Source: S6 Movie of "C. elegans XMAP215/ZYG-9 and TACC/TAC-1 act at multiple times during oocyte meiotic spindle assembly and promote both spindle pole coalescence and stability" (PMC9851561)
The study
The authors use temperature-sensitive alleles of zyg-9 (XMAP215) and tac-1 (TACC), two regulators of microtubule stability, to ask when these proteins are needed during meiotic division of C. elegans oocytes, which build spindles without centrosomes. Mutants are kept at 15°C (permissive) and shifted to 26°C (restrictive) at chosen times.

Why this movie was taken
It is one of a set of upshift experiments in control and mutant oocytes. It shows one tac-1(or455ts) oocyte in meiosis I, filmed inside an immobilised whole worm and shifted from 15°C to 26°C at the stage the authors call multipolar. GFP::TBB-2 (beta-tubulin, teal) marks microtubules; mCherry::H2B (histone, magenta) marks chromosomes. An orange sphere, added by software, indicates the upshift. Single panel, 3D Imaris view of spinning-disk confocal stacks (20 µm deep, 1 µm steps), one stack every 10 s, played at 10 frames per second. No clock is printed. Scale bar 1 µm.

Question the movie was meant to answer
How do the microtubules and chromosomes of this mutant oocyte behave before and after the temperature upshift?

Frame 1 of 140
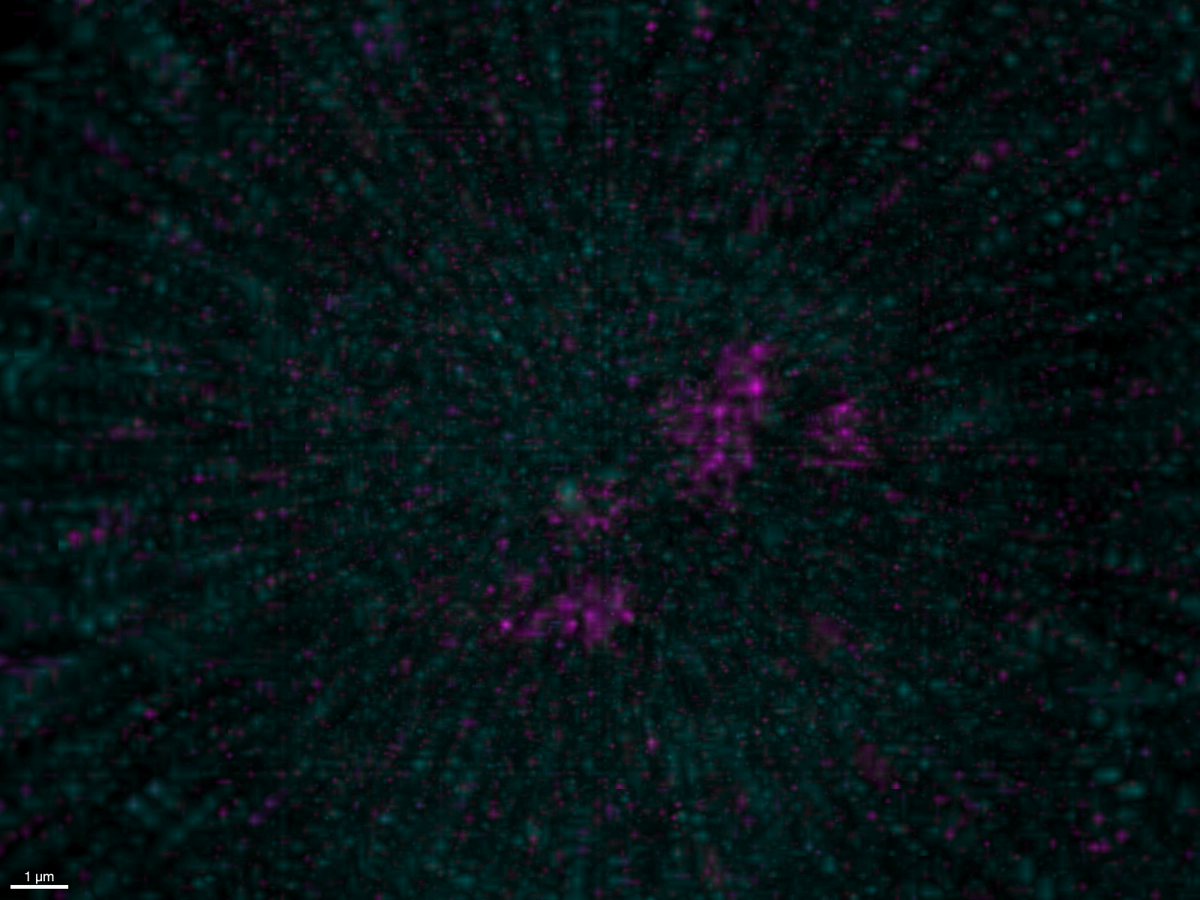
This oocyte is entering meiosis I and must build a bipolar spindle without centrosomes. A C. elegans oocyte carries six bivalents, each a pair of homologues held together by a crossover. From work in other oocytes, nuclear envelope breakdown lets tubulin in, microtubules assemble into a cage-like network around the bivalents, and small pole foci form and coalesce: the multipolar stage, then two poles. The bivalents then align, and anaphase sends one set of homologues into a polar body. TAC-1 partners with ZYG-9, an XMAP215-family protein that promotes microtubule growth; together they influence microtubule stability and pole assembly. The or455ts allele lets TAC-1 work at 15°C and be inactivated at 26°C, so an upshift at the multipolar stage asks whether TAC-1 is still needed once assembly is under way.

At present the oocyte has condensed chromosomes but no recognisable spindle. mCherry::H2B marks about four separate patches, the largest probably more than one bivalent, spread over several micrometres and not aligned. GFP::TBB-2 is mostly diffuse, with one small bright spot beside a chromosome that could be an early microtubule focus or noise in this dim signal. The oocyte is probably near nuclear envelope breakdown, and no upshift marker is visible, so it is presumably still at 15°C.

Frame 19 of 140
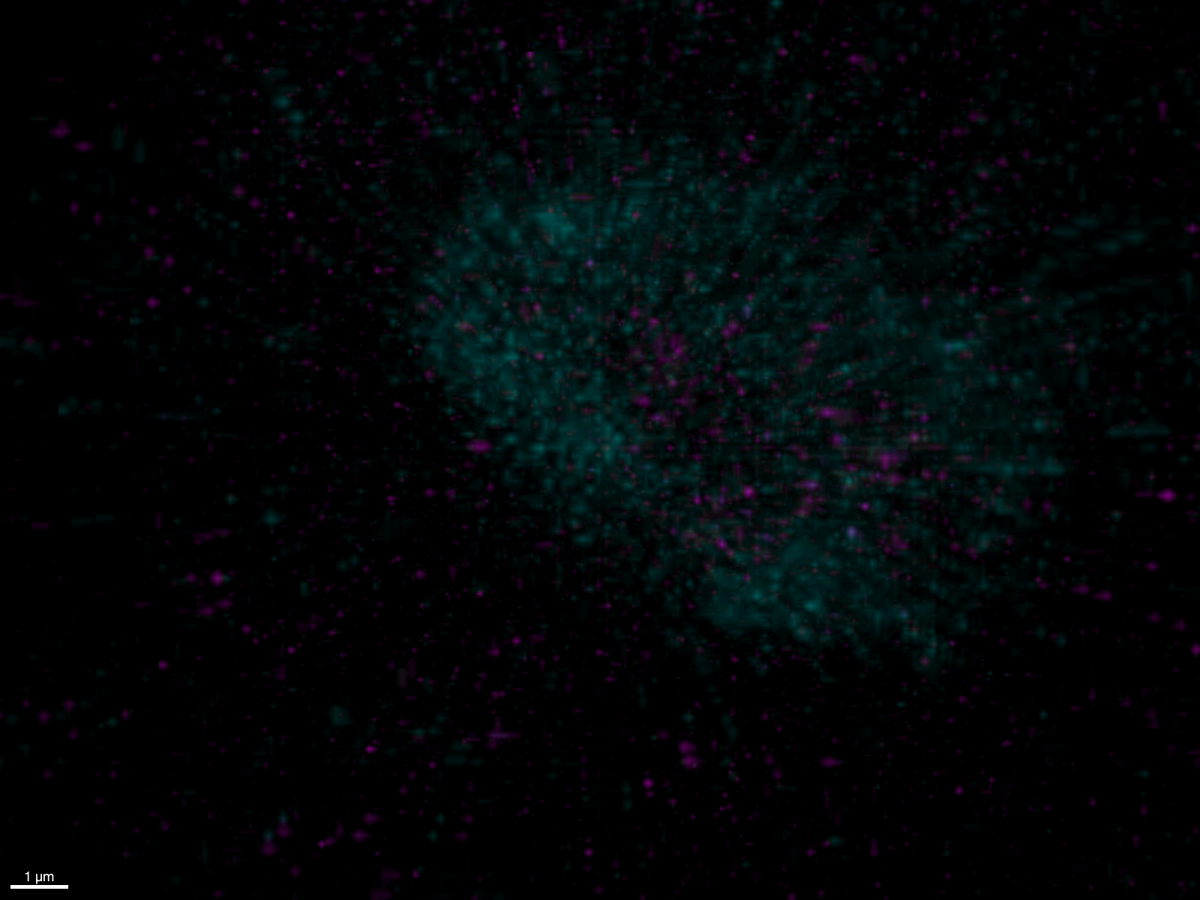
The oocyte has started building its spindle: over about three minutes, microtubules have assembled into a cage-like network around most of the bivalents. GFP::TBB-2 was diffuse at first, gained a bright patch at the periphery after about 40 seconds, and by about 80 seconds formed a rim around the histone signal. This peripheral pattern fits tubulin polymerising near the remnants of the nuclear envelope after breakdown, as described in other C. elegans oocytes (PMC7328010). One histone body lies just outside the brightest rim for about 30 seconds before a fainter, wider network takes it in. The cage may simply be dim there, or some bundles may run between bivalents, as happens after ZYG-9 or TAC-1 knockdown (PMC7328010). The network is now roughly 12 by 7.5 µm, with uneven dense regions but no discrete, stable poles, so it looks like the cage stage, before a clear multipolar stage.

The bivalents remain scattered and unaligned; their weaker mCherry::H2B signal may reflect imaging depth or bleaching. The small tubulin spot in the first frame did not persist, so it was probably noise. With no upshift marker visible, this assembly presumably occurred at 15°C with TAC-1 at least partly working.

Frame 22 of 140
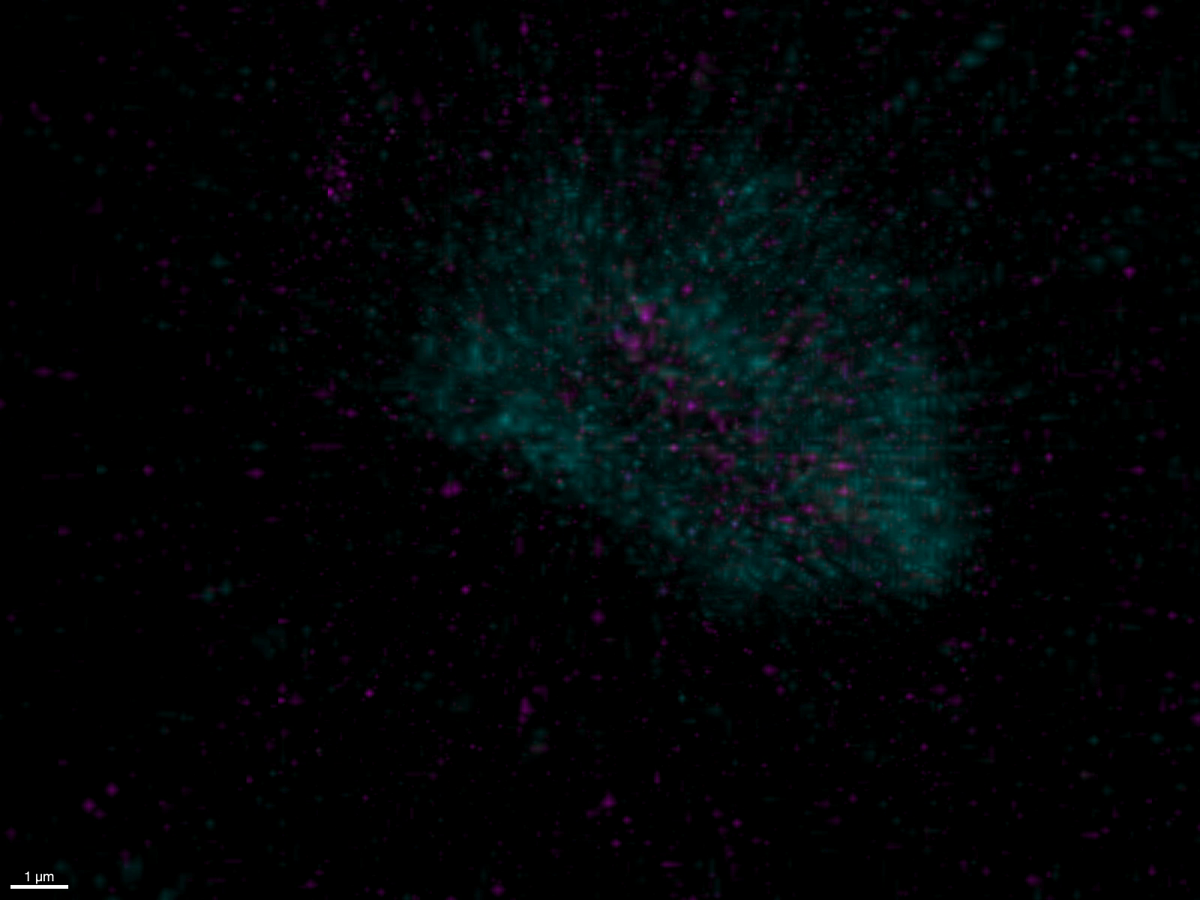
The oocyte keeps its cage-like microtubule network around the bivalents, with no clear step toward poles in these 30 seconds. The GFP::TBB-2 cage looks smaller, about 10 rather than 12 µm across, but its apparent size had already swung by more than this, and back, between neighbouring time points just before. Movement of the oocyte in depth or tilting in the live worm is therefore a better explanation than contraction. Tubulin lies closer to the histone signal than before, where the interior had been relatively sparse. This could be microtubules growing inward or assembling near chromosomes, but a tilted shell seen in projection would look the same.

Tubulin is densest at opposite ends of the network, but these broad patches have shifted from one time point to the next, so they are not yet established poles. The bivalents remain an unaligned, loose group, poorly resolved by mCherry::H2B. With no upshift marker visible, the oocyte is presumably still at 15°C, between the cage and multipolar stages.

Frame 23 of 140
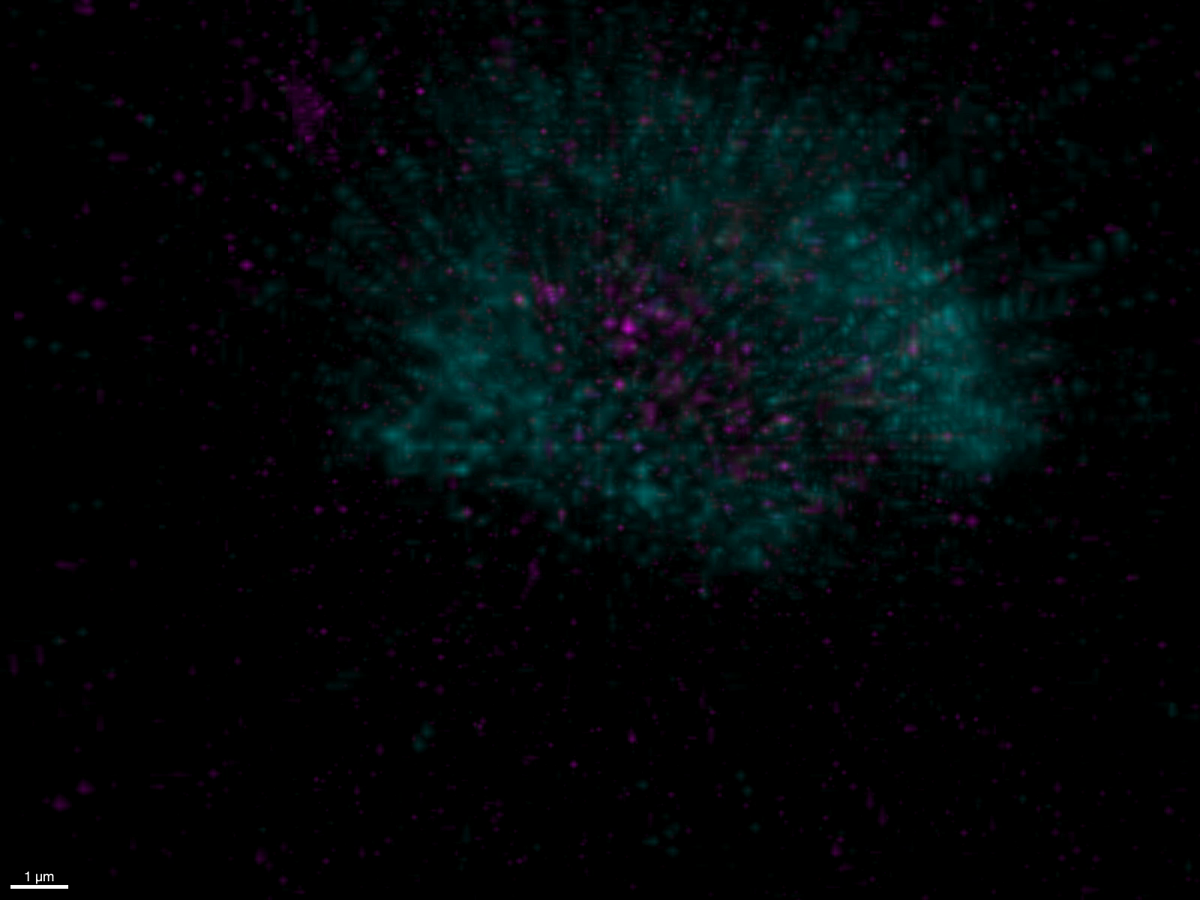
The oocyte still has a cage-like microtubule network around its bivalents. Only 10 s later, the GFP::TBB-2 network spans about 12 µm again instead of 10, and tubulin beside the chromosomes is sparse once more. A reversal this fast is more easily explained by the network tilting or shifting in depth as the worm moves than by contraction and re-expansion, although microtubules turn over within seconds and some real remodelling is possible.

Tubulin remains densest in two broad patches on opposite flanks, with the histone signal between them. These patches recur but are diffuse and ragged, so they are not yet focused poles. The bivalents, marked by mCherry::H2B, stay a loose, unaligned group near the middle. No upshift marker is visible, so TAC-1 is presumably still functional and the oocyte has not clearly left the cage stage.

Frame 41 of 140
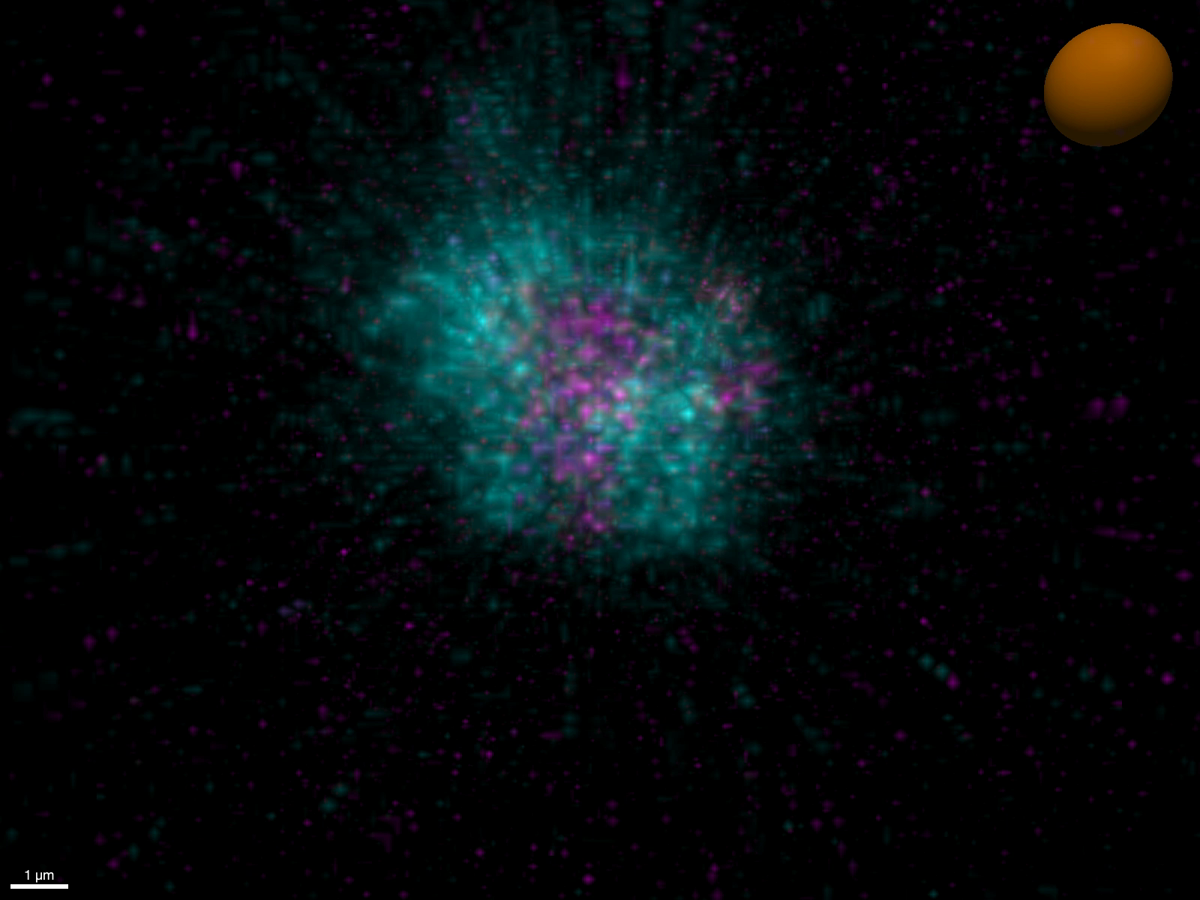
The oocyte is compacting its microtubule network around the bivalents, but it has not organised two poles. The upshift marker appears within 30 s of the previous frame, so what I called a late cage stage is what the authors stage as multipolar. Over the next two and a half minutes or so, the GFP::TBB-2 network shrinks steadily from about 12 to 7 µm across. Unlike the brief change at frame 22, this is sustained. The dense flank patches at the upshift give way to several shifting dense regions, and tubulin now fills the space between chromosomes.

Motors and crosslinkers probably draw the network inward while microtubules assemble near chromatin. Losing TAC-1 has not abolished microtubules, but warming alone can promote polymerisation, and wild-type spindles also compact, so this is not yet a mutant effect. The bivalents, clearer in mCherry::H2B, form a central group with others to one side, still unaligned. Both signals brighten, so a shift in depth may contribute.

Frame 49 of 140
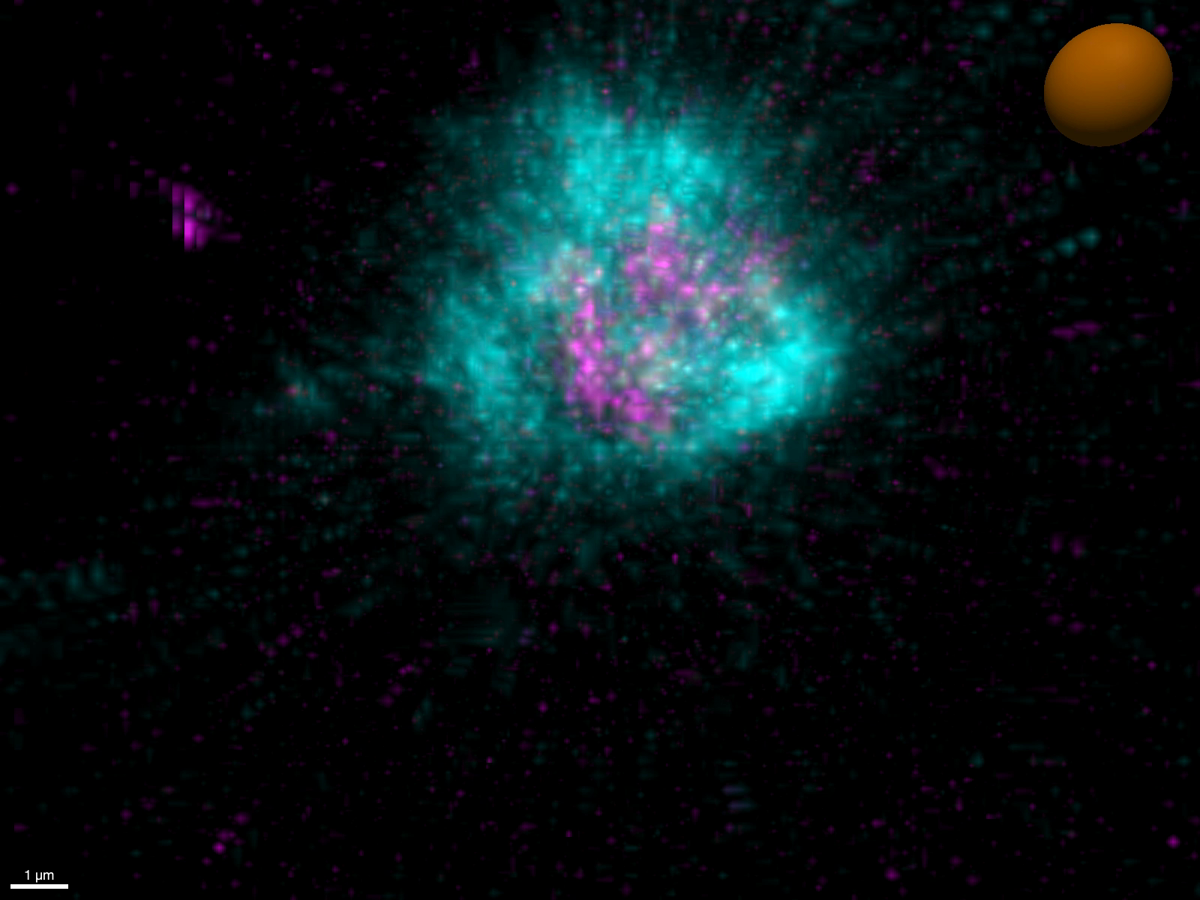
The oocyte now looks clearly multipolar: its microtubules are gathering into about three dense masses around the bivalents. The overall network stays near 7 µm across, so compaction has paused while tubulin redistributes within it. A GFP::TBB-2 concentration on one flank emerges about 40 s into the interval and persists, another strengthens over the last 20 s or so, and a third is weaker and more diffuse. Both signals brighten, so depth may contribute, but tubulin also becomes more unevenly distributed.

Minus-end-clustering motors and crosslinkers are probably bundling microtubules into pole foci. About four minutes after upshift, loss of TAC-1 has therefore not blocked focus formation, although inactivation may be incomplete. Normal oocytes also pass through this stage; the test is whether the foci merge into two.

The bivalents form a looser arc or ring between the masses, still unaligned. A separate mCherry::H2B body several micrometres away lies outside the network, so it is probably another nucleus or sperm chromatin rather than a lost bivalent.

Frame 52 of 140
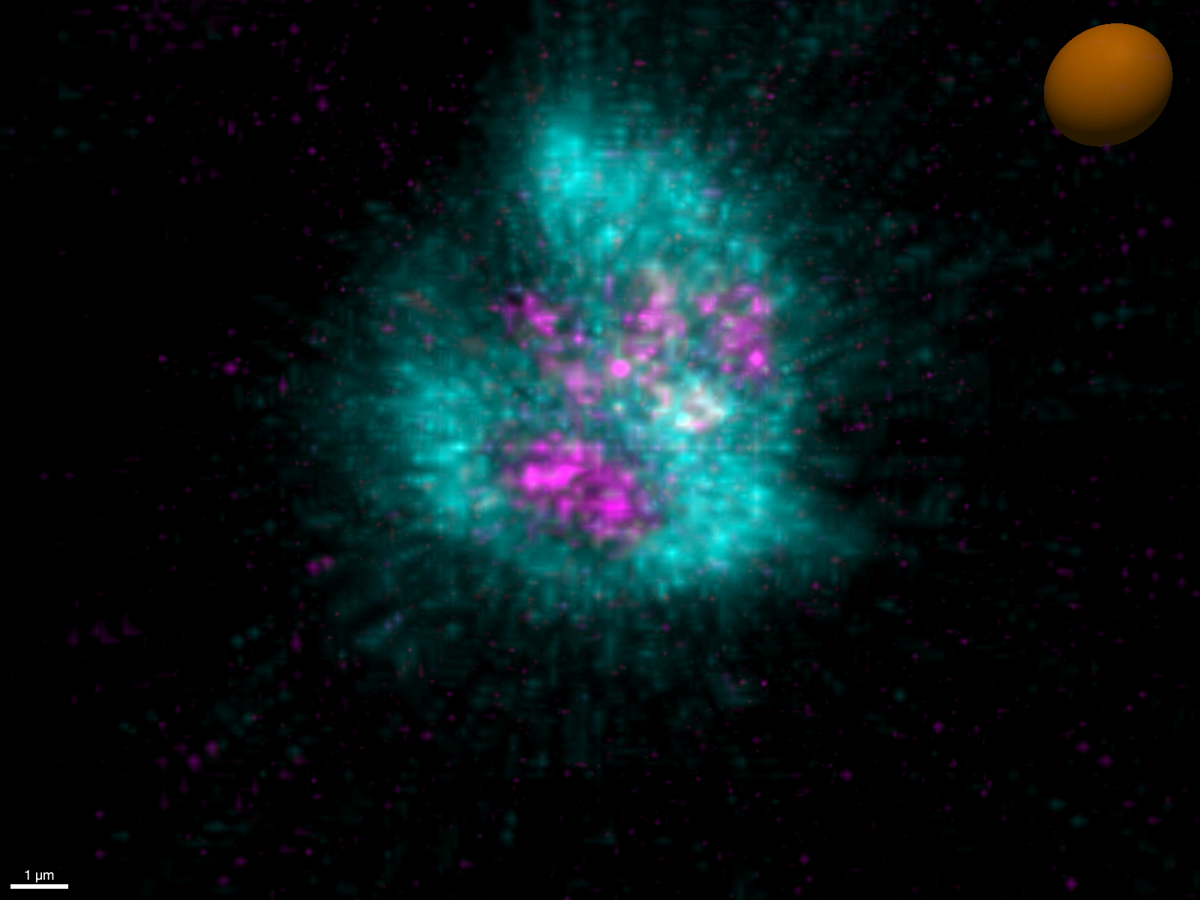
The oocyte remains multipolar about four and a half minutes after upshift, and its three microtubule masses are not merging. GFP::TBB-2 stays concentrated in the same three areas around the bivalents throughout these 30 s, so they are more than flicker, though all remain broad rather than tightly focused. The spindle has lengthened by about a quarter and the masses look farther apart, but the bivalent group has lengthened by a similar proportion, so a shift in depth could explain much of this; outward sliding or microtubule growth remains possible.

The bivalents are better separated: mCherry::H2B shows a large cluster between two masses, probably more than one bivalent, and four or so patches nearer the third. This gap is not anaphase, because there are no two poles and no alignment; the chromosomes are probably being held by competing microtubule arrays. In the study's control oocyte upshifted at the same stage, tubulin had already gathered into two opposite masses by this time, so coalescence looks late here, although two oocytes may not start at exactly the same point.

The outlying histone body changes position and then vanishes within 10 to 20 s while the spindle persists, supporting its being separate from the bivalents.

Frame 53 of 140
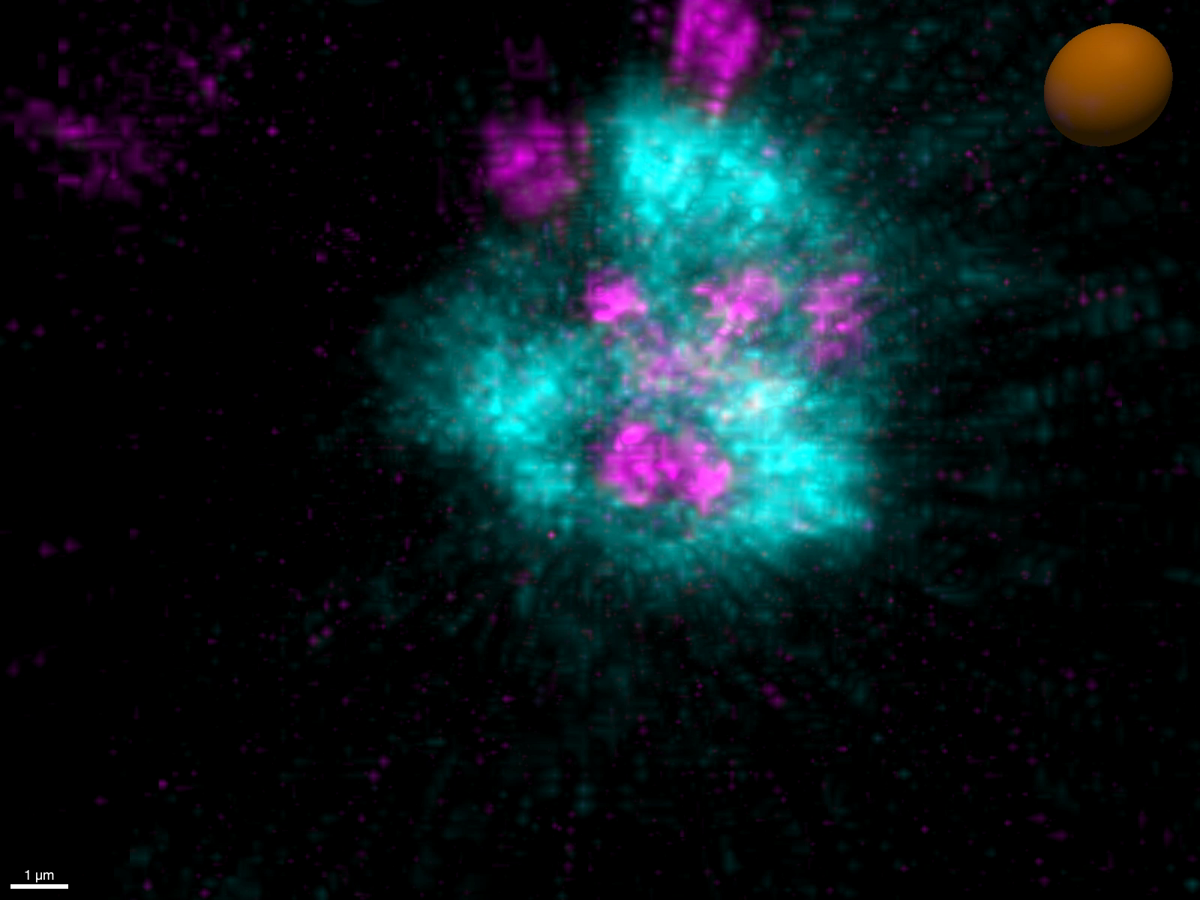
The oocyte keeps the same multipolar spindle, but the whole assembly has been displaced by about 1.4 µm within 10 s. All three GFP::TBB-2 masses and the bivalents move together with their spacing almost unchanged, so the cause is more likely movement of the oocyte or worm than forces inside the spindle. The tubulin masses look brighter and better defined, but this could be a better focal depth rather than pole focusing.

The large mCherry::H2B cluster now resolves into two lobes, probably two bivalents lying side by side, while the others remain scattered between the masses. No masses have merged and no chromosomes have aligned.

Two compact histone bodies appear beside the outer edge of the spindle, with a dimmer one farther away. They arrived too abruptly to be bivalents thrown out of the spindle, and the bivalent arrangement is intact. They are probably nuclei outside this oocyte, perhaps sperm in the neighbouring spermatheca, brought into view by the same movement.

